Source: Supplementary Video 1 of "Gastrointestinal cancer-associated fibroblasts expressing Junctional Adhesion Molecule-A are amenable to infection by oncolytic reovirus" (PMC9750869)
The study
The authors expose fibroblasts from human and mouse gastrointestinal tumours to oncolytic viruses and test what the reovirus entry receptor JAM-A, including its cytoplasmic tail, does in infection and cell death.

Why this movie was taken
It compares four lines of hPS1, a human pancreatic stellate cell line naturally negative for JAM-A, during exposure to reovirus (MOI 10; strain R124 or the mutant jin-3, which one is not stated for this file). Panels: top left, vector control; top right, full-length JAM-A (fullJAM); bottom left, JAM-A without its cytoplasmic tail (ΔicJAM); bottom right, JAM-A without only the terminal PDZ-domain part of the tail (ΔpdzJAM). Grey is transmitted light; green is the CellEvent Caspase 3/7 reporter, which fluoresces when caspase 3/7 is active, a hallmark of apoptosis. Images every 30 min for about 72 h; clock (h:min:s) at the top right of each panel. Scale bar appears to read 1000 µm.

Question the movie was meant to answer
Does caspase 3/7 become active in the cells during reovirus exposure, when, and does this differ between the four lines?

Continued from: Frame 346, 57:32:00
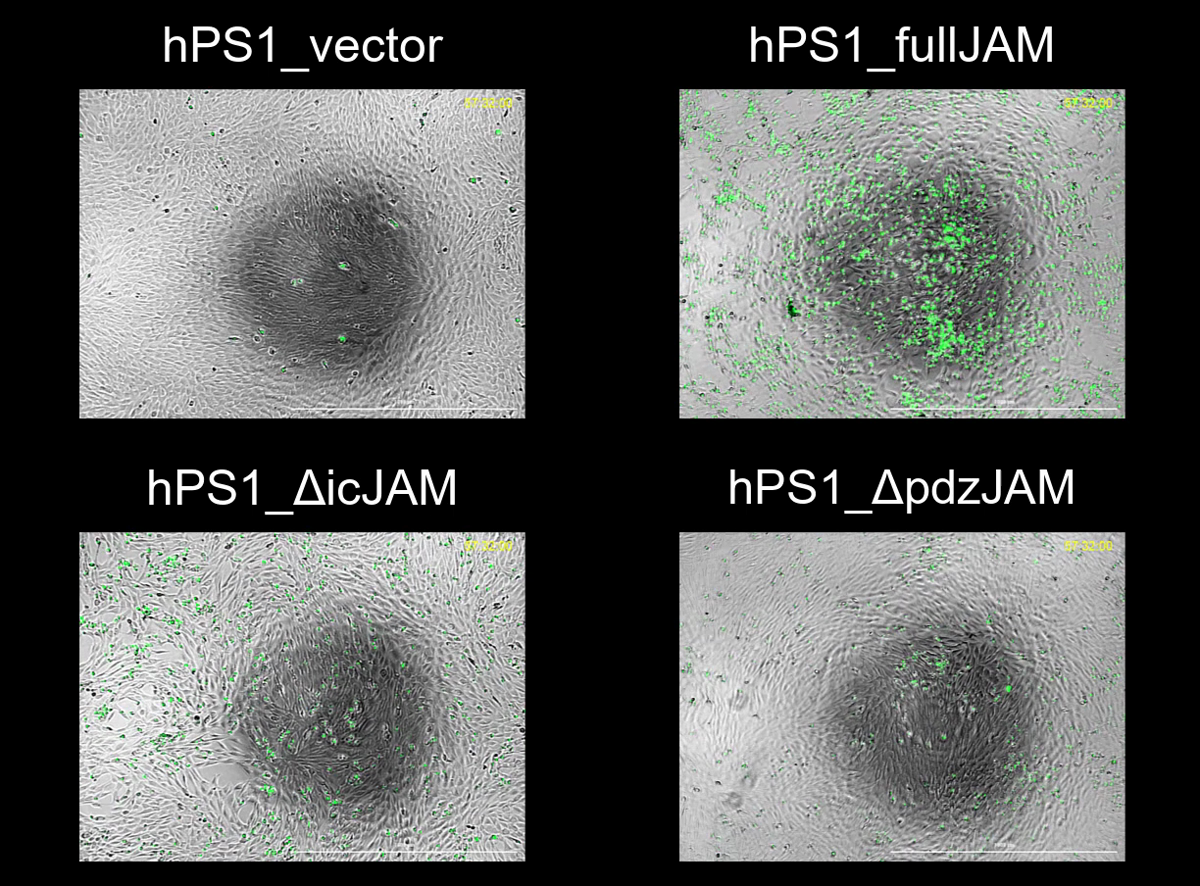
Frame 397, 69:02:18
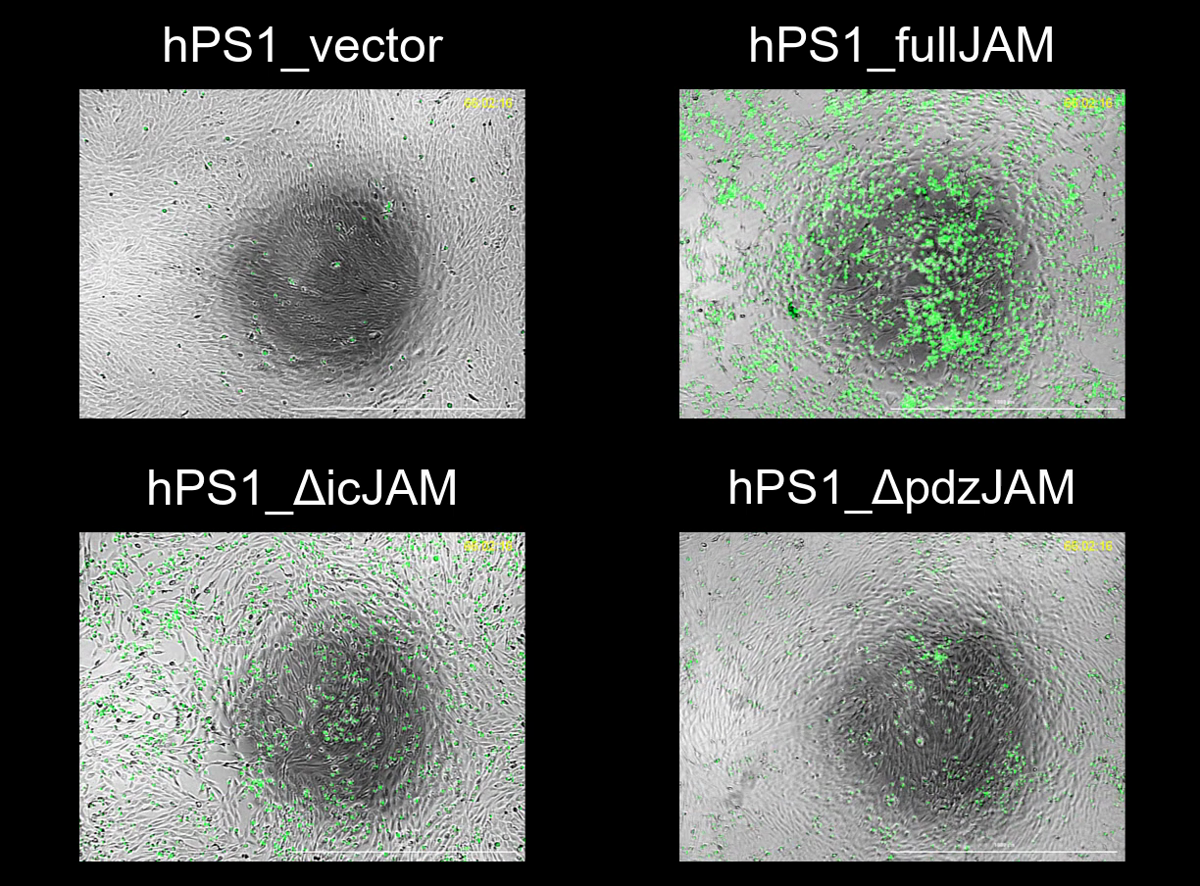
By 66 h the fullJAM layer is breaking apart, with death outpacing replacement. From about 60 h, smooth cell-free gaps open in and around its dense centre and widen, and the long spindles thin to strands among rounded, caspase 3/7-positive cells. In other cells, executioner caspases cut adhesion proteins and activate ROCK1-driven contraction, so dying cells probably round up and let go of the dish. Retraction of neighbouring survivors could also widen the gaps.

ΔicJAM cells continue their slower rise, roughly doubling their positives, with many more in the centre and dark, shrunken cells in the sparse region, but spindles still cover much of the dish. ΔpdzJAM positives also more than double: the upper-central cluster condenses, the lower-right group thickens, and new positives appear toward the margins. Vector cells roughly double their few spots to nearly 50 but keep an intact, aligned layer.

All three receptor lines far exceed vector, which fits death favoured by JAM-A's outer domain and modified by its tail or by receptor level. In the same group's later work, unmodified hPS1 resisted R124 and became sensitive when JAM-A was switched on by deleting ZEB1 (PMC12617759). Vector survival does not identify the strain, because jin-3 killing of fibroblasts also tracked JAM-A there, and jin mutants did not replicate in primary human fibroblasts (PMC3480499).

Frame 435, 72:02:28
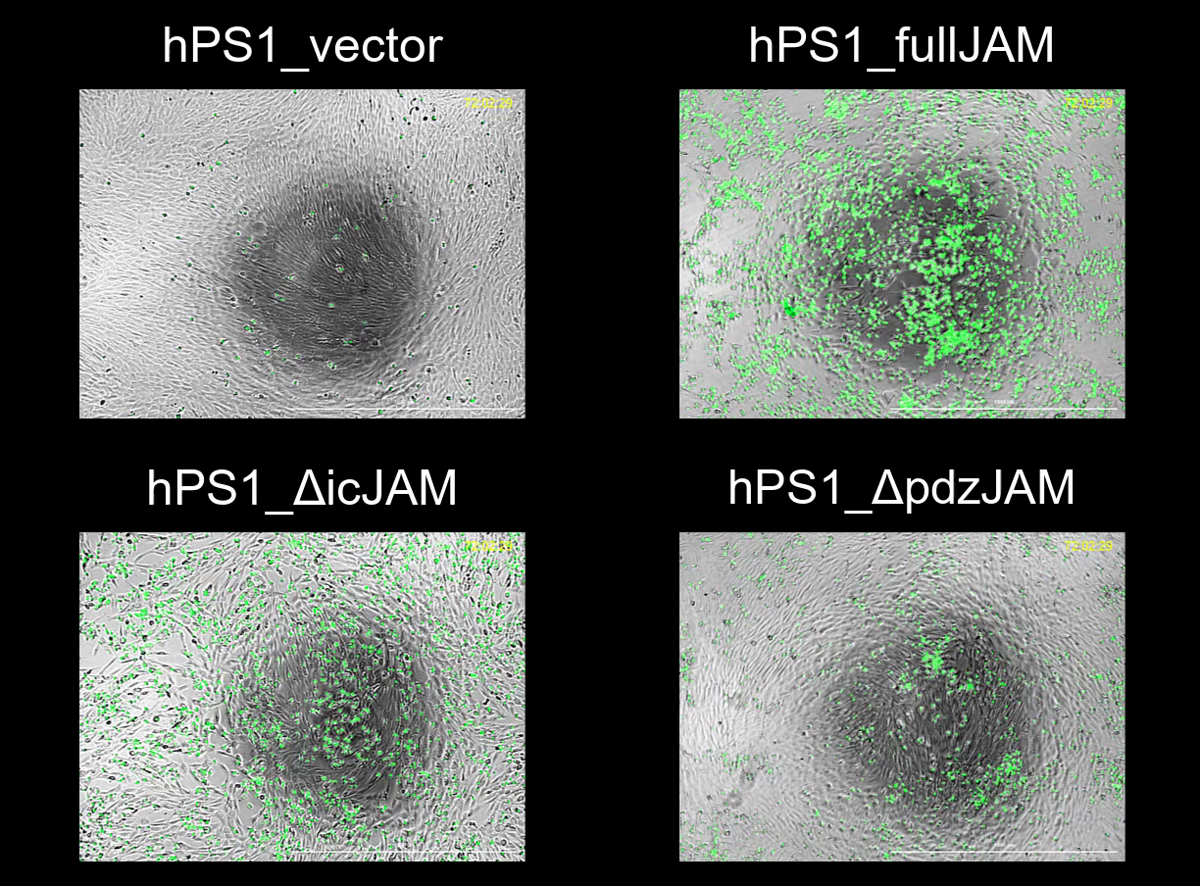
The fullJAM line is running out of living cells: over these last 6 h its cell-free gaps merge further and the remaining spindles in the centre thin to a few strands, while the number of separate caspase 3/7-positive spots levels off and they gather into clumps and strings. The positive area still grows by about a fifth, so part of the levelling is spots merging. The rest probably means most susceptible cells have already died, with loosened dead cells sticking together, rather than that killing has stopped.

ΔicJAM cells are still on the rising part of their curve, gaining about a third more positives, many among central spindles that remain attached. ΔpdzJAM cells now rise proportionally faster, by about 60%, in the upper-central and lower-right clusters and across the surround, but keep most of their layer. Vector cells stay intact with a small, slowly growing scatter of fewer than 100 positives.

Caspase activation therefore starts earliest and goes furthest in fullJAM, then ΔicJAM, then ΔpdzJAM, with vector far below. JAM-A appears to promote death, and its tail is not strictly required. Receptor levels, virus yield and uninfected controls would be needed to tell whether the tail alters entry, replication or death signalling.

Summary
HPS1 pancreatic stellate cells lack JAM-A, whose outer domain is the known reovirus receptor. In other cells, reovirus enters by endocytosis, replicates in the cytoplasm and can trigger apoptosis. CellEvent reports the executioner caspase step; virus itself is unseen. For the first 20 h, cells of all four lines spread, moved and filled space, with only sporadic caspase 3/7 activity. FullJAM cells began dying singly from about 22 h. Foci built up from about 33 h, though most positives lay outside the first focus, and apoptosis was widespread by 57 h. This fits infection that matures unevenly, perhaps with later spread. From about 60 h their layer opened into gaps, and by 72 h few spindles remained in its centre, probably because dying cells rounded up and let go. ΔicJAM and ΔpdzJAM cells both began a slow rise at about 32 h. ΔicJAM then steepened from about 42 h, while ΔpdzJAM lagged until after 48 h; both were still rising at the end. Vector cells packed into an intact, aligned layer with a small rise in positives after 48 h.

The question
Yes: caspase 3/7 becomes active, and the lines differ in timing and extent. FullJAM responds first and most, passing 100 positive spots per field at about 39 h; ΔicJAM does so at about 47 h and ΔpdzJAM at about 54 h, while vector stays below 100 to the end. At 72 h the counts are roughly 1,600, 1,300, 600 and under 100. The movie answers this clearly as a visual comparison, but only partly explains it. JAM-A appears to favour death, and the tail is not strictly required. In the same group's later work, unmodified hPS1 resisted R124, and deleting ZEB1 turned on JAM-A and sensitised the cells (PMC12617759). One field per line, unequal starting densities, unknown receptor levels, no uninfected controls and an unstated strain prevent assigning the differences to the tail. Lost or clumped dead cells also make spot counts unreliable late, especially in fullJAM.

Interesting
1. The tailless ΔicJAM line dies more than ΔpdzJAM, which keeps most of the tail, yet the two rise together from about 32 to 40 h and part only afterwards. The remaining tail could restrain later infection or death, or ΔicJAM could simply have more surface receptor. The difference is clear; the cause is very uncertain. Test: match surface JAM-A by flow cytometry, then measure virus binding, yield and death, with mock controls.

2. FullJAM apoptosis enlarges from separate foci between 33 and 48 h, which could mean cell-to-cell spread. Confidence is low to moderate: at MOI 10 most receptor-bearing cells could be infected at once, and local stress or gathering of dead cells could contribute. Test: stain viral protein over time, and add neutralising antibody after entry to block second-round infection.

3. Vector cells, without JAM-A, go from about five positives to over 70 after 48 h, as they become confluent. This could be crowding and turnover of a larger population, or low-level JAM-A-independent infection. Confidence in the rise is good, in its cause low. Test: run uninfected, density-matched vector cells alongside, and stain infected ones for viral protein.

